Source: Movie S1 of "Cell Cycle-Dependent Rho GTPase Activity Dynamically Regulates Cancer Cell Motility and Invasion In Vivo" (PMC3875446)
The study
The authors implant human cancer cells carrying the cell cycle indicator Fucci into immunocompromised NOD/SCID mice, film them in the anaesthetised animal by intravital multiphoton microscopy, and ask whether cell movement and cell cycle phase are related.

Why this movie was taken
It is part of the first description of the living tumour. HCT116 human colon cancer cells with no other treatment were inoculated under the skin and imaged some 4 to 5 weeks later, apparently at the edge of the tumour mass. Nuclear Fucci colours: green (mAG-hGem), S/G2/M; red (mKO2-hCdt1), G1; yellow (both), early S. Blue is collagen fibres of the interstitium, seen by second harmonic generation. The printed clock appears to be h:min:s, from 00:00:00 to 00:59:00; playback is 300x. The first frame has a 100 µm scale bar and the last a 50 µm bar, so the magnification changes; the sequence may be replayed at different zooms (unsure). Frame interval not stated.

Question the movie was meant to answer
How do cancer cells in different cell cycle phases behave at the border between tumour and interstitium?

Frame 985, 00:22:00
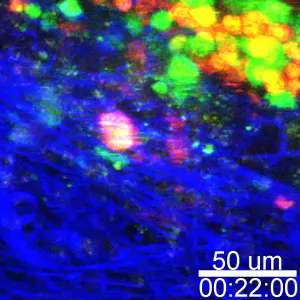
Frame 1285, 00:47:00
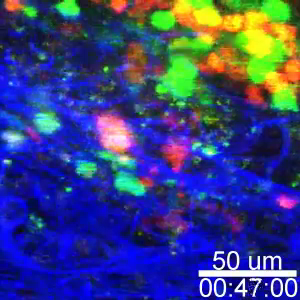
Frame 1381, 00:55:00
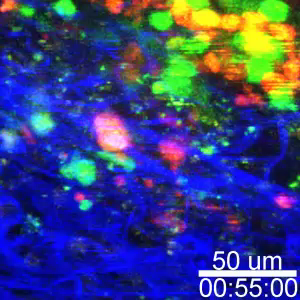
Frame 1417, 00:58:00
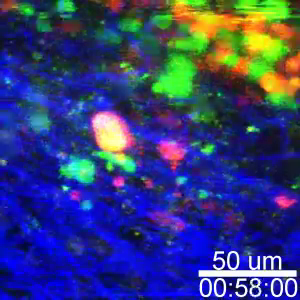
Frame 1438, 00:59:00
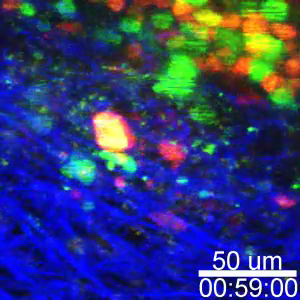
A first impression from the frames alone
MAG-channel bodies arrive in bursts, rest for many minutes, then one relocates within a minute. Lobed mAG-channel bodies occupy sites that were empty or only faintly marked at matching depth phases before 31 min. They hold those sites through later depth cycles. By 49 min the larger body has left its site, and its neighbour at the collagen side of the round body is suddenly larger. Resident tumour nuclei hardly move over the same hour. A displacement of about 15 µm within a minute is fast for a carcinoma cell and fits an amoeboid leukocyte with bright autofluorescence or ingested mAG material. If it were an S/G2/M tumour cell, it would be the only fast phase-biased mover in the film, so its identity decides how the movie is read. Both passes show the same recording, so the replay does not replicate the event.

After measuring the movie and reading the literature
"Invading" green tumour cell may be host scavenger
In one film, a green body that the paper tracks as an invading dividing-phase cancer cell rests about 17 minutes and then jumps about 20 micrometres between two one-minute images; its identity is untested, and a host scavenger cell carrying tumour debris is a serious alternative to a cancer cell.

What this film cannot settle comes first: no host or tumour-membrane marker is present, so the identity of the moving cell is untested. What can be seen is one event, in one place, in one of four movies.

At the tumour edge, four reference objects shift at most 1.6-2.7 um per minute while focus swings through a 7-8 minute cycle. One green mass behaves differently. Its site in the collagen is dark for 31 of 31 minutes, then fills between minutes 31 and 32. A smaller piece moves left at about 9 um per minute and settles. Both rest for 14-17 minutes. Between the images at 48 and 49 minutes the larger body leaves and the smaller grows from 270 to 755 pixels; the new object is first stretched towards the old site. In 11 of 11 later frames matched for focus the old site stays emptied and the new one filled. This excludes two fixed bodies exchanging visibility. The step is 16-23 um. Summed green changes by only 2% across the jump, but in 9 of 11 later focus-matched comparisons it is 8-37% lower, so I do not claim lasting conservation.

Identity is inferred. The colour is mAG-like with no excess blue, which argues against plain autofluorescence but fits both ingested tumour protein and a real S/G2/M cell. The jump far exceeds the paper's average of 1.39 um/min and is nearer to, though above, neutrophils in mouse subcutaneous tissue. Separate small red and green bodies lie nearby, and one such pair moves together once, 14-17 um in a minute; one living cell with nuclear probes should not show that. Against the phagocyte reading, the red body touching the lobed one appeared after its arrival and stayed behind when it jumped, and outline alone does not separate it from tumour nuclei.

The source paper knows the motion. Fig 1C follows these bodies at 400-second intervals and presents them as invading S/G2/M cancer cells. The jump, rests and red-green pair step are not evident there. I found no host-cell control in the passages retrieved or the antibody table. Macrophage uptake of tumour fluorescent protein is known, so this would be a new case of a known kind.

I give about 50% to a debris-carrying host phagocyte and 32% to a fast tumour cell. Original z-stacks, a myeloid reporter and a tumour membrane label would decide. One event says nothing about the paper's population statistics or ARHGAP11A experiments.

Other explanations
1. Living S/G2/M HCT116 cell(s) moving amoeboidly (the paper's reading): about 32%. For: mAG-like colour, size, tumour edge, two bodies on one path, and the red body staying behind as an independent neighbour. Against: the single-step speed, split and re-merge, no comparable mover in the field. Fast amoeboid tumour cells exist, so not excluded.
2. Apoptotic bodies or dying-cell fragments moved by flow, pressure or an unseen host cell: about 12%. For: round 3-6 um red and green pieces, later fall in summed signal. Against: abrupt steps followed by rest while the slim companion and a nearby speck stay put.
3. Highly autofluorescent leukocyte without tumour protein: about 5%. Against: little red or blue excess. Weak test, because 940 nm excites NAD(P)H poorly.
4. Two fixed bodies at different depths exchanging visibility: about 1%. Against: 11 of 11 focus-matched frames, no return, intermediate elongated shape.
5. Splice, registration or drift: under 1%. Both passes agree, neighbours do not jump, drift under 4 px.

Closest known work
Nearest: PMC3875446 (source, opened): same bodies and path, read as tumour cells, figure sampled at 400 s. Left as new: one-minute kinetics and the host-cell alternative.
Nearest for the explanation: PMC4358226 (opened at passages): tdTomato particles under 5 um from B16 tumours taken up by CX3CR1+ host macrophages. Same: host phagocytes holding tumour fluorescent protein. Differs: lymph node, no Fucci, no misread invasion.
PMC2645696 (opened at passages): neutrophils in mouse subcutaneous tissue, about 8 um/min; infection, no tumour.
PMC8234170 (opened at passages): carcinoma cells 1.2 um/min on thin fibres.
PMC6210921 (opened at passages): FUCCI review repeats the source's claim; notes Bouchard et al. on migration of FUCCI-red cells after pre-irradiation.
PMC9038224 (opened at passages; no tissue speed figure found).
PMC6962235 (opening only): macrophages and neutrophils clear necrotic debris.

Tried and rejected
Focus exchange: rejected, 11 of 11 focus-matched frames. Drift or splice: rejected. Blue-emitting autofluorescence: cyan look is overlying collagen signal; excess blue near zero. General signal conservation: rejected; holds only across the jump. Red body as proven cargo of the lobed body: rejected; it stays behind. Automatic nearest-neighbour steps of wide-view nuclei (n = 2654, median 0.88, p95 3.52, p99 6.11 um) are inflated by focus and mismatches, an upper bound. Tumour-nucleus area and solidity (n = 79, median solidity 0.86) overlap the lobed body's and include merged nuclei, so shape alone does not separate them. Faint upstream body at k25-31 not proved to be the same cell. Correction to my first version: nine searches, not ten.

